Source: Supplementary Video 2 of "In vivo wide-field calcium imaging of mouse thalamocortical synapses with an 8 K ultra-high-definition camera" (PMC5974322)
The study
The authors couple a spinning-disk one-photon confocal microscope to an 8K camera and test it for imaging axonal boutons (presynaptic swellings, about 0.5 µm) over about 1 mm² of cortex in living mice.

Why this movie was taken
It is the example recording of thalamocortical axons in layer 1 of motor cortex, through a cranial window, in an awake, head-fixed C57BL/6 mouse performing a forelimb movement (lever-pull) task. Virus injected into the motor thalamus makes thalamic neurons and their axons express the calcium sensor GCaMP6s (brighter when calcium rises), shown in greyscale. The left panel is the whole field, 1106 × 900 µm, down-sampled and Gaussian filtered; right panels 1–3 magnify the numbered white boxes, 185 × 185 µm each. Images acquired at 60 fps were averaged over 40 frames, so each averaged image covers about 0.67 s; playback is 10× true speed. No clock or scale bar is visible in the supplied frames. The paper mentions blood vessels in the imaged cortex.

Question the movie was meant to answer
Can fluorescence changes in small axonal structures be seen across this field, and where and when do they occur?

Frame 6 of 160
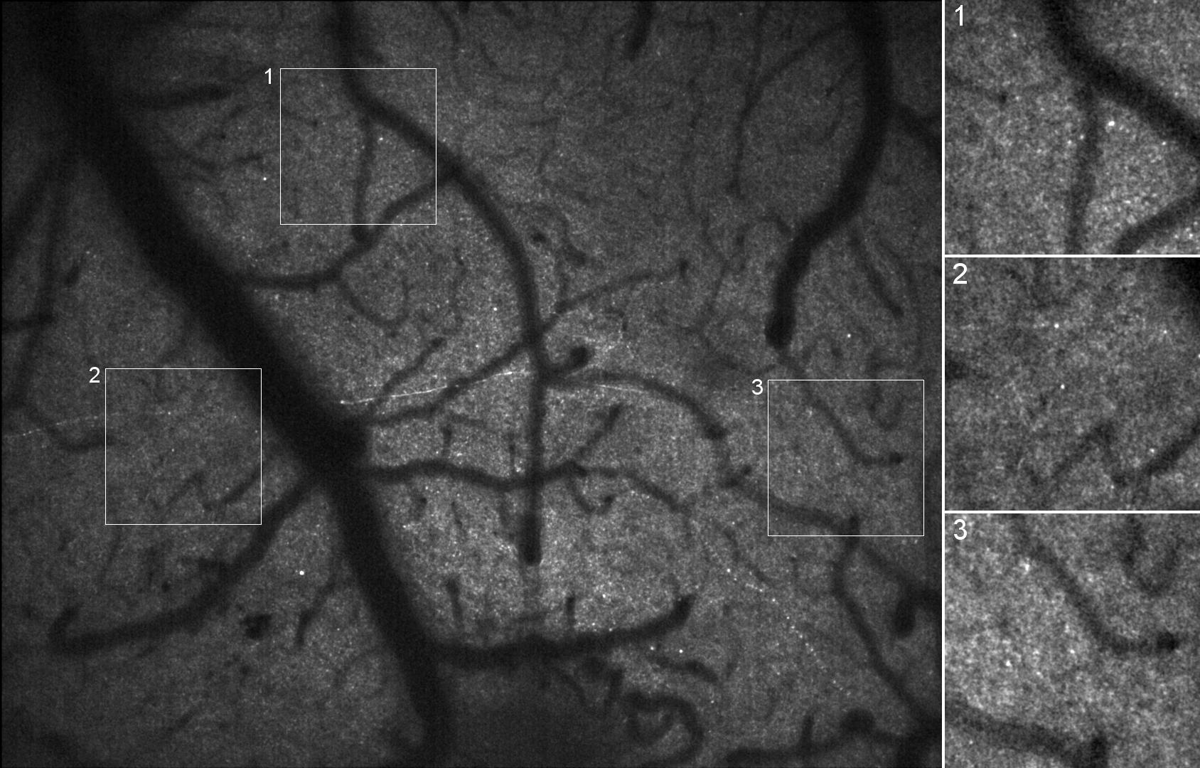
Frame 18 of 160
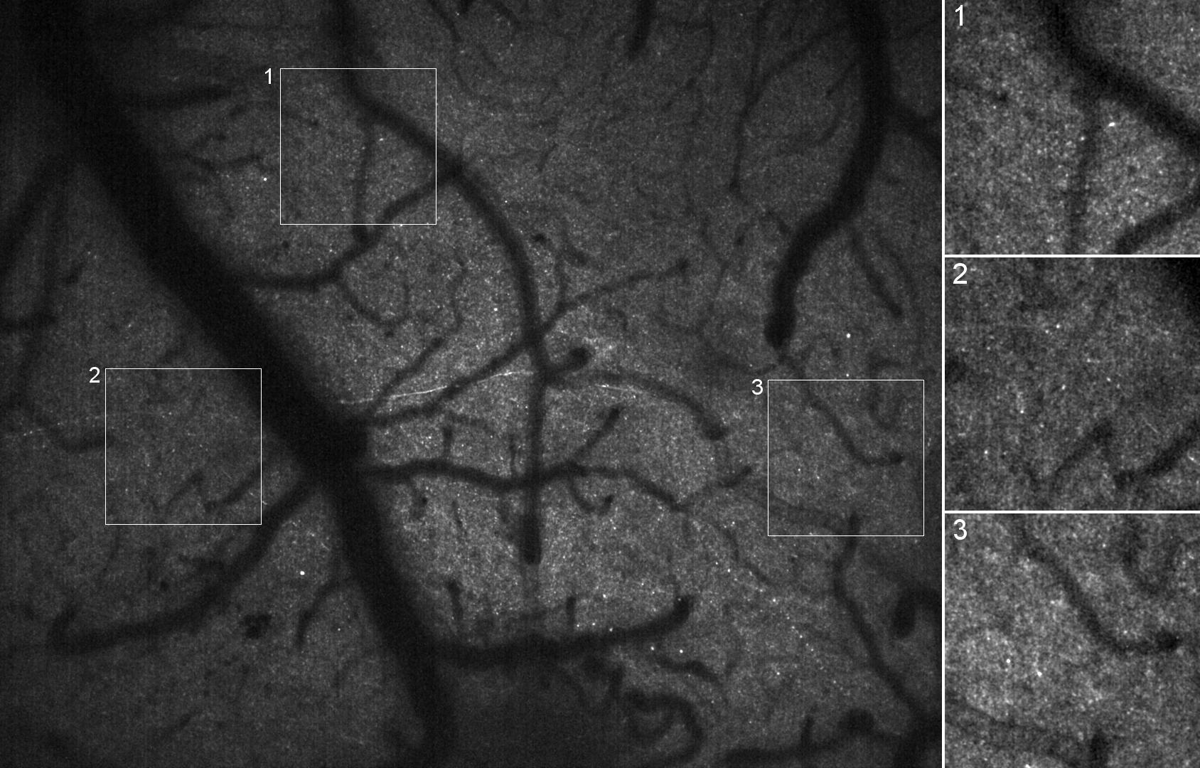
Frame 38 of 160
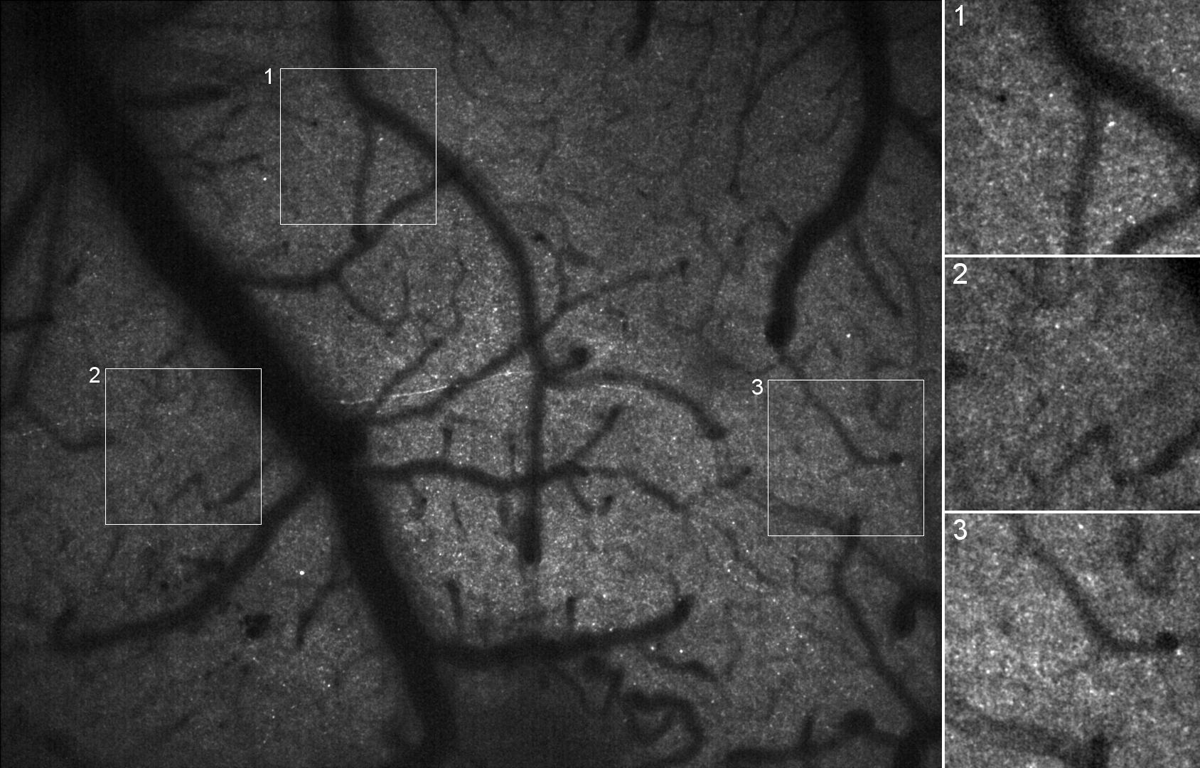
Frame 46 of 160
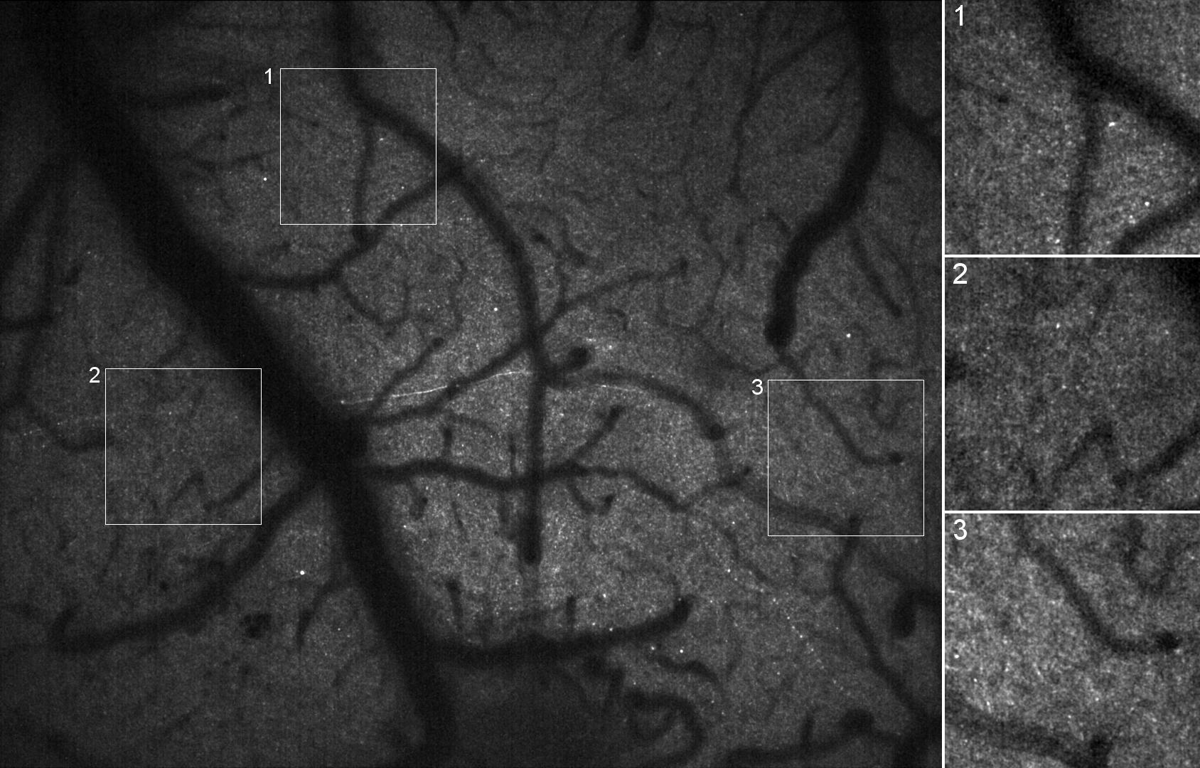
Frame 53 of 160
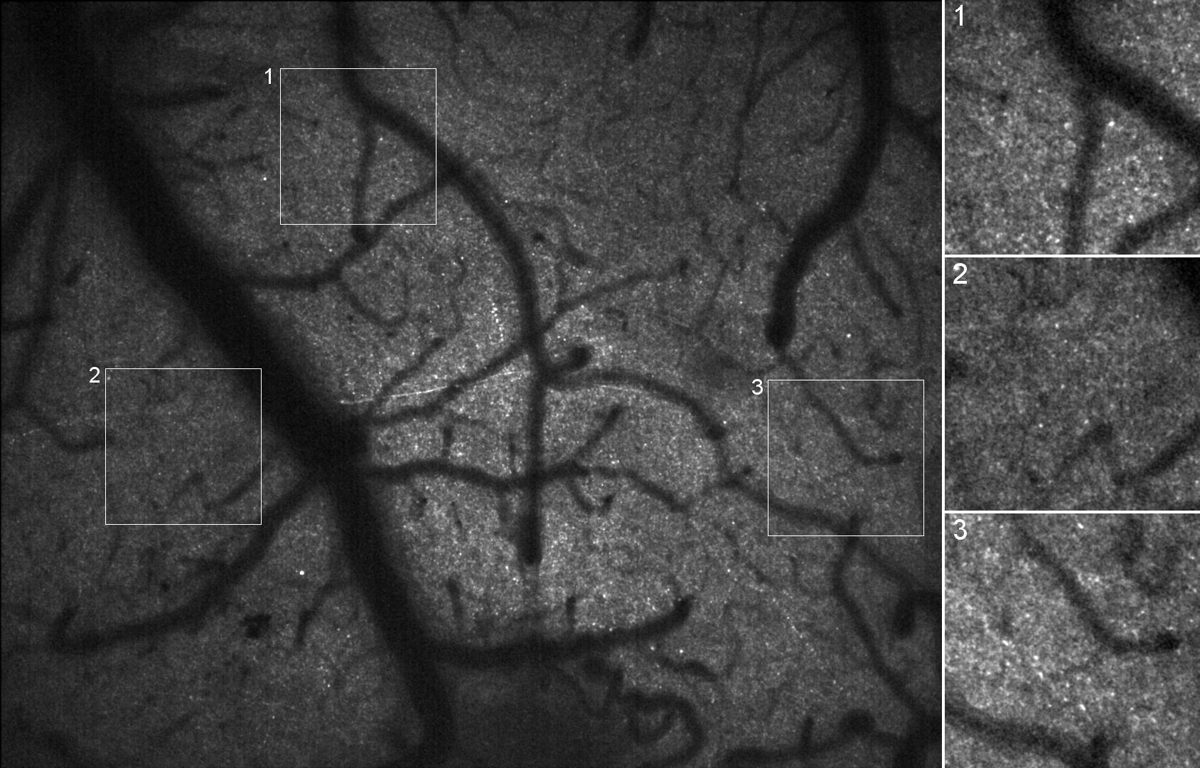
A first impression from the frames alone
Bead-row axon misses volleys that follow a long pause and joins those that follow a recent one. Seen: full volleys begin near frames 6, 13, 37, 52, 61, 91, 116 and 158. The bead row lights at 13, 52, 61 and 116, and stays dark at 6, 37, 91 and 158. The dark volleys at 37, 91 and 158 each come at least 24 frames (about 16 s) after the previous full volley began. Those at 13, 52 and 61 come 7-15 frames after it. The volley at 116 follows a smaller rise at 109 by 7 frames, and the row relights weakly in the smaller rise 12 frames later (129-131). Inference: this axon's recruitment may depend on recent history, such as a second movement in a series, a retry or post-reward action, or thalamic excitability left by the previous volley. A fixed set of movement-tuned axons would not by itself predict this order. Caveats: few volleys, rule found after the fact, history before frame 6 unknown, 116 counts only if the small rise is included, and the small rises at 101-103 and 109 also follow recent activity with the row dark.

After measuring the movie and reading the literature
One axon joins surges selectively; pause rule unproven
In one mouse doing a lever task, one row of thalamic nerve endings lit strongly in four of eight large activity surges in motor cortex and weakly or hardly at all in the other four, but eight surges cannot show that a recent earlier surge decides which ones it joins.

What the claim needs most is absent: lever, lick and reward times, and volleys beyond these eight. Cause is therefore untested.

What is seen is solid. The field brightens in eight full volleys, with four smaller rises. A row of beads left of the central vessel lights strongly in four of the eight (13, 52, 61, 116), with closely similar bead patterns each time. It is weak in two (6, 91; about 30% of a strong rise) and nearly dark in two (37, 158), so the first reader's 'dark' is too strong for half of those. Image drift stays within a tenth of a pixel, and focus does not separate strong from weak volleys. Seventy-one spots over 60 µm away follow the same course, which fits one thalamic neuron's wide arbor of the kind the paper maps in Fig 6. It is not the paper's Seed 1 axon.

Does a recent volley decide? Only with one choice. If the small rise at 109 counts as history, all seven volleys with known history fall in order (p 0.006), whichever volley is dropped. If only full volleys count, p is 0.10; if every small rise counts as history, 0.051. If all eleven events must be explained, p is 0.14: the row stays dark in three of four small rises although each follows recent activity, and is weak in the fourth. Short windows of preceding haze also favour the idea for full volleys (best p 0.014 of five windows). The rule was picked after looking. Among 42 groups of spots unlike the row, 12 pass p<0.05 under at least one of the three definitions, mostly in the opposite direction, so a neat rule in one axon is weak evidence.

A plainer account is that volleys differ in which axons they include: 91 groups show 62 join/miss patterns. Whether whole volleys come in two types is less clear. Without row-like spots, the lit/unlit split is the best of 35, but second of 35 under stricter removal. Different movements or outcomes could cause this (inference).

Volley size does not explain it (rho 0.33, p 0.30). Video 1 cannot test it. All figures were opened; none plots this row. The nearest opened papers report independent arbors (this paper) and mixed thalamic axon coding in a forelimb task, and no interval rule. I score it a real but ordinary case of selective recruitment, in one arbor of one mouse, with an unproven history rule.

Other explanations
1. Recent activity decides recruitment. About 12%.
FOR: counting the small rise at 109 as history, amplitude against log interval gives r -0.96, two-sided permutation p 0.006 over 7 volleys, robust to dropping any one volley (r -0.94 to -0.97); at most 2 of 91 groups are as negative. Mean haze in the preceding 8 frames, full volleys only: rho 0.86, p 0.014; 6 frames: p 0.036; the other three windows p 0.07-0.12.
AGAINST: strict intervals give r -0.68, p 0.10 two-sided; all small rises as history p 0.051; all 11 events rho -0.48, p 0.14, and no history window reaches p<0.05 for them. Of four small rises, all following recent activity, three leave the row dark (101, 108, 145) and one is weak (128). The rule and the 109 choice were made after looking; no correction applied.

2. Different movements or outcomes recruit different axons, and these happen to come in series. Plausible and included in the best reading; untested, no behaviour data.

3. Volley size. About 5%. Row against haze rho 0.33, p 0.30; lit 4.2-14.2, weak or dark 9.2-12.7.

4. Haze leakage, drift or focus. Under 3%. Shifted-pixel controls rise 0.4-1.3 against 21.7-33.5 for the far spots in strong volleys; drift and sharpness do not differ. At f37 haze was as high as at f6 yet far spots rose only 1.4 against 6.3.

5. Residual calcium or indicator nonlinearity. About 5%. Row was at baseline before 52, 61 and 116, slightly raised before 13. GCaMP6s may miss few spikes (established), so dark is not proof of silence.

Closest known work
PMC5974322 (opened), the nearest: same movie, same kind of result, wide arbors of co-active boutons and different axons with independent timing. Left as new: this particular arbor's volley-by-volley membership, and the untested interval idea.

PMC8937217 (opened by keyword): POm thalamic axons in forepaw S1, subsets active at stimulus, response or reward. Same: mixed thalamic axon recruitment in a forelimb task. Differs: area, two-photon, average aligned to behaviour; leaves single-axon encoding for later work.

PMC10492837 (abstract only): climbing fibres carry movement and reward signals in a lever-pull task; other pathway.

PMC7304593 (abstract only): structural bouton changes in motor cortex layer 1; no activity rule.

Eight searches returned no paper reporting that thalamocortical axon recruitment depends on the interval since the last population event. The search covers only titles and abstracts in the open collection.

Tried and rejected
Drift, repeated frames, focus, haze leakage and volley size as explanations. Fig 6g as held-out data, since the row is neither plotted seed with confidence. Three interval definitions and five history windows: only the 109 definition and two short windows on full volleys reach p<0.05, uncorrected. Two volley types as a firm conclusion: first of 35 splits, then second under stricter removal. Video 1 as a replicate. Spot-level p values, because spots on one axon are not independent.

